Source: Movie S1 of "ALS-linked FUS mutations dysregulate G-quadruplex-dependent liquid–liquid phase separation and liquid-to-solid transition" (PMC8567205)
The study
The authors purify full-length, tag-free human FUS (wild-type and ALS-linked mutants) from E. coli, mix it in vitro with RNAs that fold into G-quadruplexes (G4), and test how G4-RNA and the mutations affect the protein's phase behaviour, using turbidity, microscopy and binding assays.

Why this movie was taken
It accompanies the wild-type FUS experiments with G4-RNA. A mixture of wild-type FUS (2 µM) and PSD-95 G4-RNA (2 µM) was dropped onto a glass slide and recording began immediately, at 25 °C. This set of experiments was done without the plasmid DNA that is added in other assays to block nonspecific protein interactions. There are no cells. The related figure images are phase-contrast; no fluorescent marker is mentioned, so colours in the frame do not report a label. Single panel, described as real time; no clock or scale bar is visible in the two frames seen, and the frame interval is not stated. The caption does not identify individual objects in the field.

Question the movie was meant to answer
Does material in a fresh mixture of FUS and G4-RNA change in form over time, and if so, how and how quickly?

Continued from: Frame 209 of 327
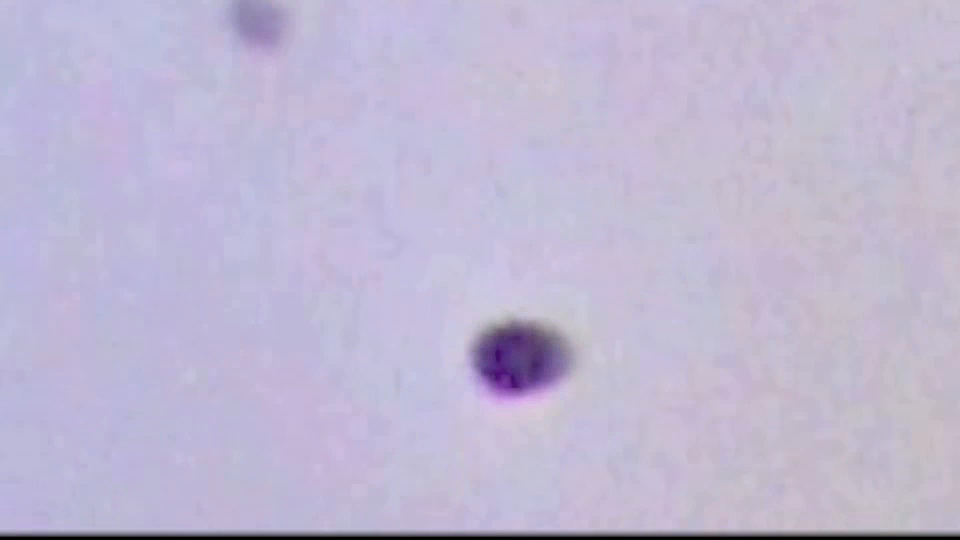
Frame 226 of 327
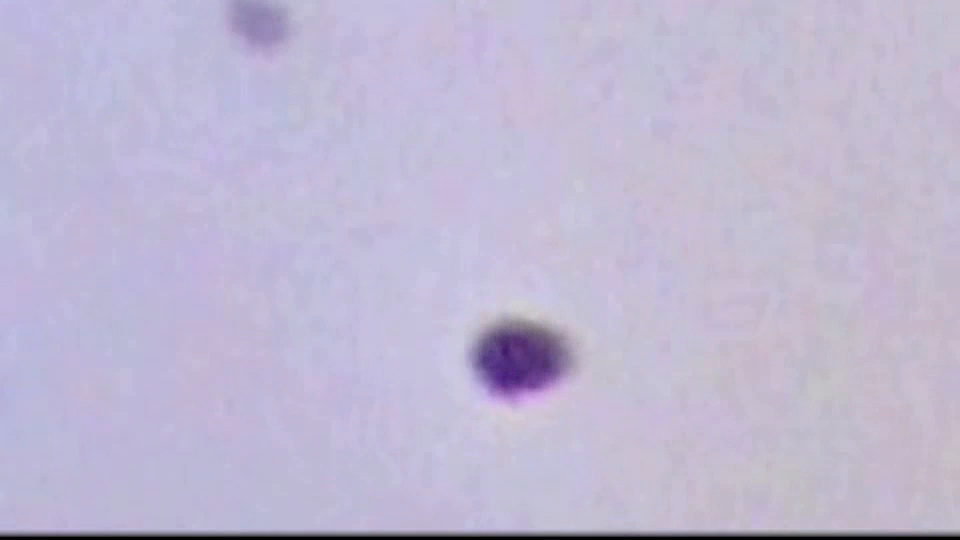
The FUS–G4-RNA body holds its egg shape, with no return toward a circle. Its length and proportions stay the same through frame 226, and no separate neighbour reappears. That persistence favours lasting contact or coalescence over a brief overlap of two passing bodies, although a stationary pair at different depths is still possible.

The dark flecks I noted at frame 209 shift and then largely smooth away, so they were probably compression, not internal structure. The interior now looks more evenly dark, and the lower edge is softer and slightly more angular. Both changes sharpen at frame 226 with a picture refresh, so they do not yet show further deformation.

The stalled shape fits a FUS–RNA network too viscous or too cross-linked for surface tension to round it up quickly, but a liquid pinned to the glass would stall in the same way. No new condensates appear in the surrounding solution.

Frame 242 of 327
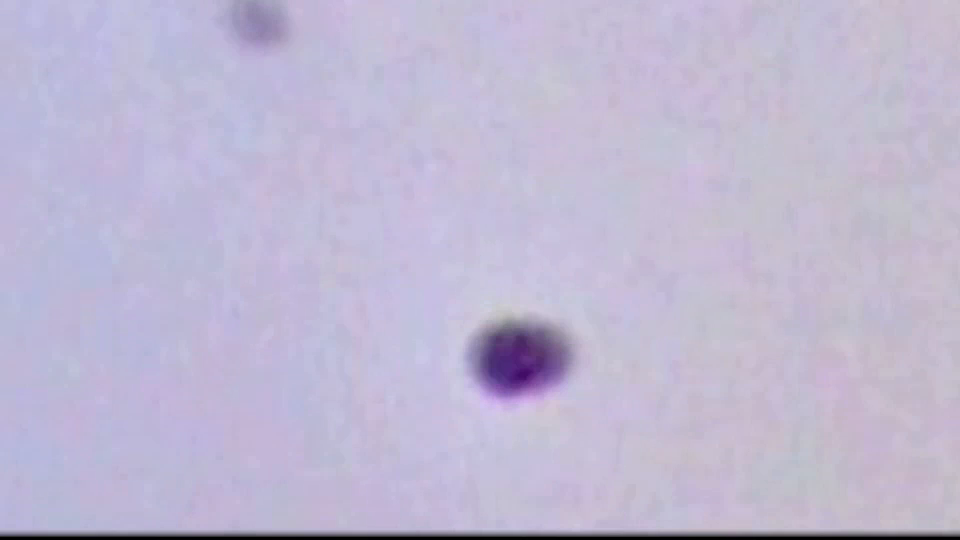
The FUS–G4-RNA body keeps its length and remains elongated, so the material has still not relaxed to a sphere. The slightly angular lower edge I noted at frame 226 has smoothed by frame 234 and stays smooth, so it was probably a passing picture effect, not the start of irregular clumping.

In frame 242 the end where the neighbour was taken in looks blunter and fuller, making the egg more nearly a symmetrical oval. Slow surface-tension flow inside a viscous droplet would do this, moving material into the narrow end before the long axis shortens. But it arrives in a single picture refresh, and a small tilt could look similar, so it must persist to count.

Dark patches inside the body hold through frame 241 and are redrawn at 242, so they do not show separate FUS-rich or RNA-rich regions. No separate neighbour reappears, which still favours lasting contact or coalescence, while pinning to the glass or a stiff network could explain the incomplete rounding.

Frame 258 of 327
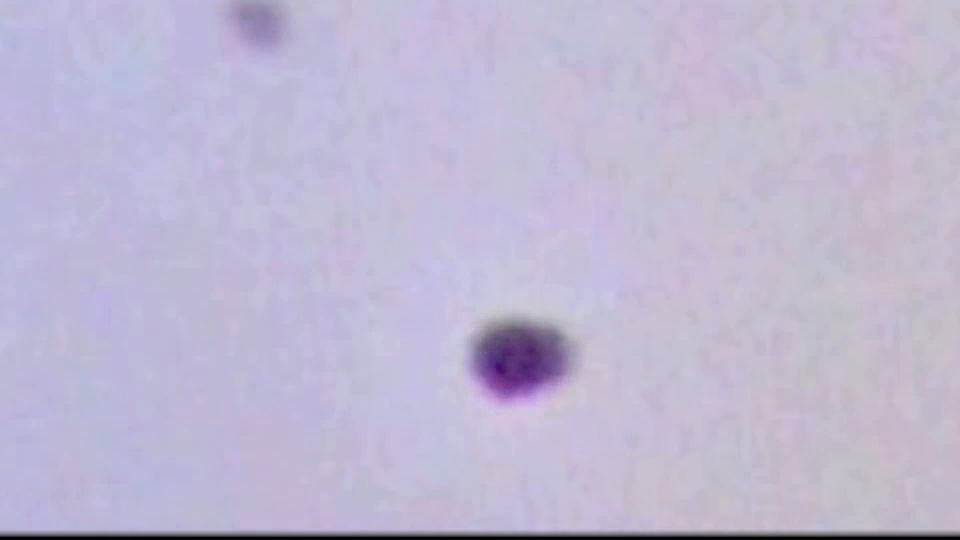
The FUS–G4-RNA body is still neither rounding up nor lengthening: its long axis is the same as at frame 242, within the blur of its edge. The fuller oval I described there did not hold steadily. The end where the neighbour was taken in looks tapered again from frames 250 to 256, so that note is not good evidence of surface-tension flow.

At frames 257 and 258 the lower edge comes to a blunt corner and the outline looks more angular. I dismissed a similar corner after frame 226 as a passing picture effect; its return makes a real unevenness more plausible, although it again sharpens with a picture refresh. A patchy grip on the glass or a stiff FUS–RNA network could hold such a corner against surface tension, while a slight tilt could produce it without any deformation.

No separate neighbour or new condensate appears, so the joined, non-spherical form is persisting, with its fluidity unresolved.

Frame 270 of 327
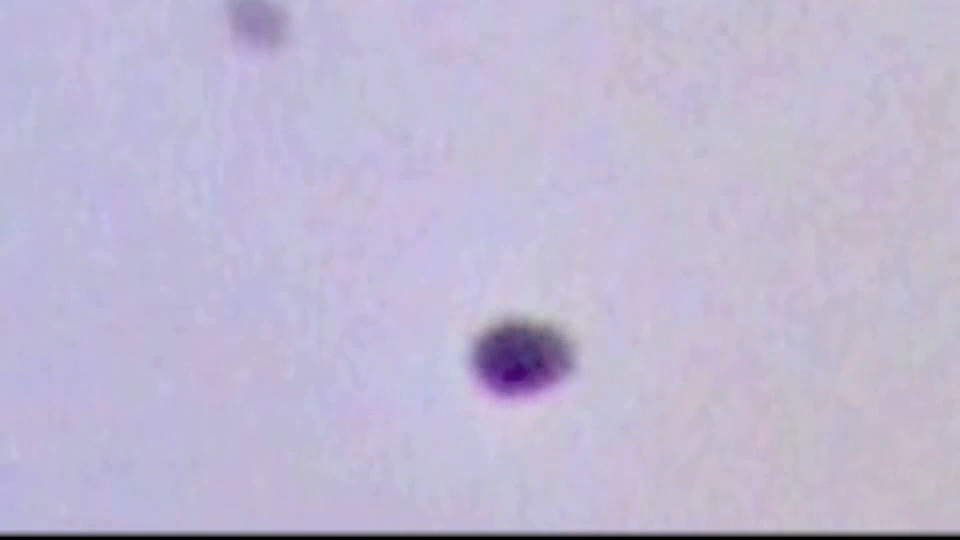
The FUS–G4-RNA body is keeping its elongated, joined form, with no measurable rounding up or further lengthening: its long axis matches frame 258 within the blur of its edge. Its proportions have hardly changed since about frame 153. Whatever process drew it out has therefore stalled, leaving a shape that either surface tension cannot quickly erase or contact with the glass holds in place.

The blunt lower corner lasts through frame 265, then smooths into a curve at 266 with a picture refresh and stays smooth. This second disappearance weakens the case I made at frame 258 for a real unevenness held by patchy grip or a stiff network.

A darker patch appears low in the body at the same refresh and holds through frame 270. It could be thicker or denser material, or a slight tilt, but its timing makes compression just as likely, so it does not show internal demixing or hardening. No neighbour separates and no new condensate appears.

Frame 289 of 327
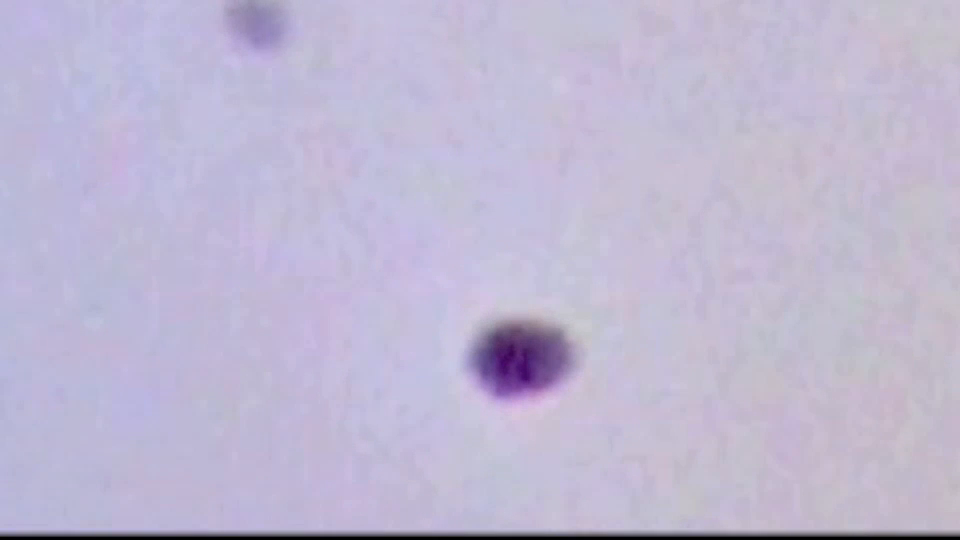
The FUS–G4-RNA body is still stalled in its joined, elongated form. Its length and width match frame 270 within the blur of its edge, no neighbour separates and no new condensate appears. It has kept the same proportions for well over 100 frames, probably about four seconds if playback is real time. That is too short to call it solid. In other work, fresh droplets of a FUS mutant coalesce with relaxation times of several seconds or less (PMC8510580), while chilled FUS droplets fused over 20–40 s (PMC4660210). A viscous liquid, a stiffening network and pinning to the glass all still fit.

One slow change does accumulate: the body's margin is now about a fifth less sharp than at frame 201, while its dark core has barely grown. The material may be loosening or spreading thinly at its edge, or the body may be moving slightly in depth.

The blunt lower corner returns by frame 282 and holds through 289, though its sharpness still follows picture refreshes. The dark patch I noted at frame 270 is redrawn as streaks, so neither is evidence of separate protein- or RNA-rich regions.

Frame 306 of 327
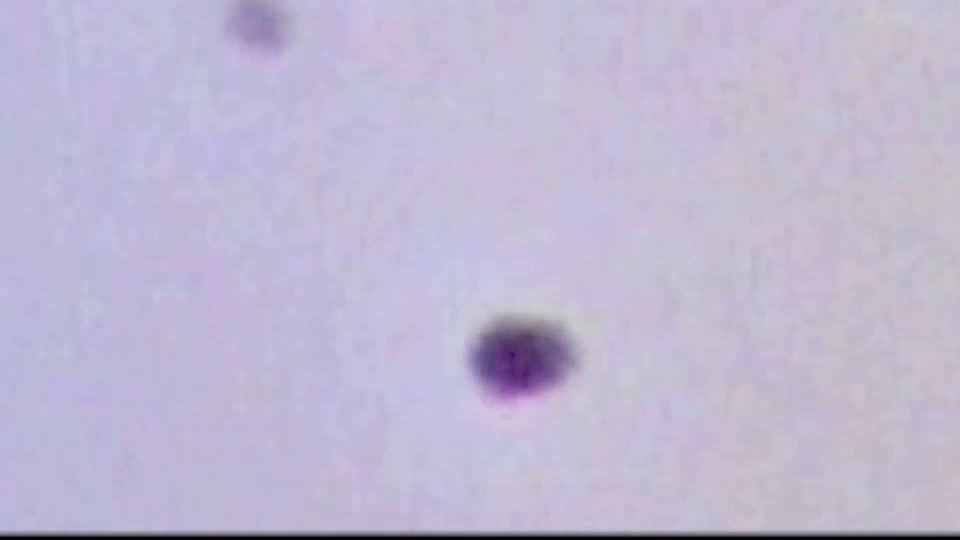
The FUS–G4-RNA body remains stalled: its length matches frame 289 within the blur of its edge, no neighbour separates and no new condensate appears. The longer it stays elongated, the harder it is to picture as a free, low-viscosity droplet. A slow FUS–RNA network, pinning to the glass or a stationary solid pair all still fit, and an unchanging shape cannot separate them.

The blunt lower corner is gone by frame 298 and the edge stays curved through 304, so I gave its third appearance too much weight at frame 289; a corner that comes and goes with picture refreshes is poor evidence of a stiff irregularity. The internal streaks likewise give way to a dark central patch, which is itself redrawn at 305. From that refresh the body's edges look softer and its interior paler, perhaps from a slight depth change, but two frames are too few to suggest spreading or dissolving.

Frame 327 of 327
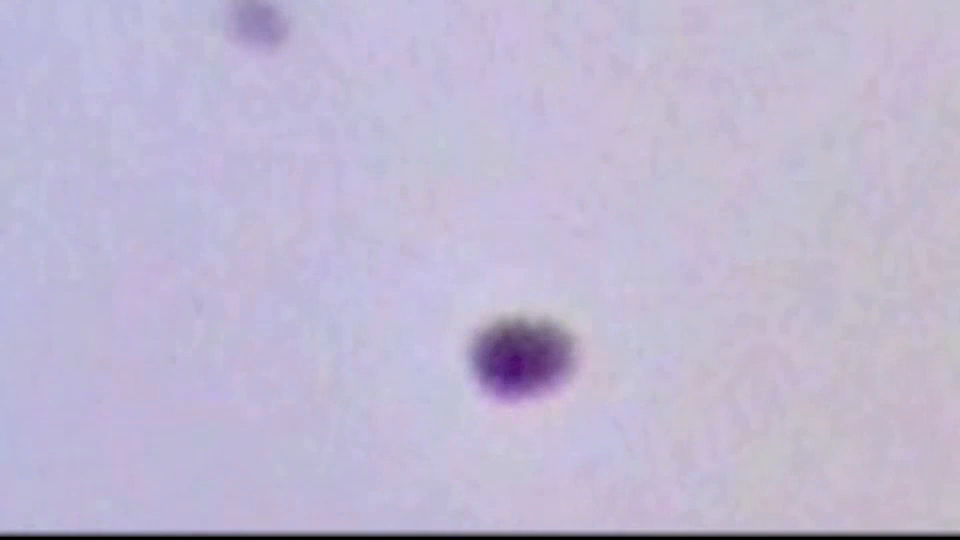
The FUS–G4-RNA body ends the movie stalled and elongated, still about 1.3 times as long as wide, matching frame 306 within the blur of its edge. Its interior is darker again by frame 319, so the paleness I noted from frame 305 was not the start of dissolving. The smoother oval outline and off-centre dark patch at frame 322 arrive with another picture refresh, then hold; they are too weak to show rounding or internal demixing.

So the material changes form: a round, light-focusing body slips at frame 114, thickens at 122, reaches its elongated shape by about 153 and roughly doubles in outlined area by 201, about three seconds at 30 frames per second. It then holds its proportions for about 125 frames while its margin slowly softens. A liquid droplet collapsing into a solid-like aggregate as FUS–RNA contacts tighten is the best-fitting explanation. In companion recordings from the same study, lone droplets darken in much the same way while neighbours stay bright and sharp, so neither refocusing of the field nor fusion is required. Collapse onto the glass remains possible; fluorescence recovery after bleaching would test whether molecules still exchange.

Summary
FUS binds G-quadruplex RNA through its RGG regions, while its tyrosine-rich N-terminal domain makes weak contacts with other FUS molecules. An RNA that holds several FUS molecules can therefore concentrate them; in other work, 2 µM PSD-95 G4-RNA promotes FUS condensation, though a large excess reverses it (PMC13309791). Here a smooth, round, light-focusing body, probably a liquid condensate, keeps its form for 113 frames (nearly 4 s, assuming 30 frames per second) while a current carries another body past. At frame 114 it slips by about a twelfth of its diameter. From frame 122 it thickens, bulges toward its faint neighbour and loses its bright centre, reaching about 1.3 times as long as wide by frame 153. Its outlined area doubles by about frame 201. From then to 327 (about 4 s) it keeps its proportions, its margin slowly softens and it never rounds up.

Whole-field refocusing is unlikely: the dark object near the field edge keeps its contrast and sharpness. The study's companion recordings are stronger evidence. In Movie S3, made with another G4-RNA, one droplet turns dark while the larger droplet beside it stays bright and sharp, and a lone droplet later goes from ring to dark oval. In Movie S2, made with this mixture, another lone droplet slips, dims and becomes slightly oval while a nearby one stays sharp.

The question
Yes, for form and speed. A round, refractile body becomes a dark, non-circular one over roughly frames 114–201 (about 3 s) and does not recover by frame 327. Conversion of a liquid droplet into a solid-like aggregate is the best reading, held with moderate confidence; darkly refractile, angular FUS assemblies have been read as gel-like or solid elsewhere (PMC4660210). Solidity is inferred from appearance, not measured, and four seconds without rounding is within the relaxation time of some FUS liquids. Collapse onto the glass, or a change in this body's own depth, remains possible. Fusion with the neighbour is neither shown nor required. The movie follows one body, without an RNA-free control, so it cannot show that G4-RNA causes the change.

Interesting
1. The droplet slips just before it changes, while its neighbour and the edge object do not; the lone droplet in Movie S2 also slips as it begins to dim. Uneven grip on the glass, or a stiff FUS–RNA patch nucleating at the surface, could start the conversion. Low to moderate confidence. Timing slip and darkening in many droplets on bare and passivated glass would test this.

2. The conversion takes seconds, whereas droplets of a FUS mutant without this RNA lost the ability to fuse with a half-life near 1.5 hours (PMC8510580). G4-RNA cross-linking FUS could bypass slow aging, or the droplet could collapse by wetting the glass. Low confidence in the cause, because protein and conditions differ. Photobleaching during the change, with a G4-disrupting RNA mutant, would separate them.

3. The projected area more than doubles, although the dark core stops growing while the margin softens. The body could flatten, absorb its neighbour, or open into a looser aggregate. The larger image is clear, but real growth is uncertain because blur enlarges it. Confocal stacks with labelled FUS and RNA would measure volume and density.

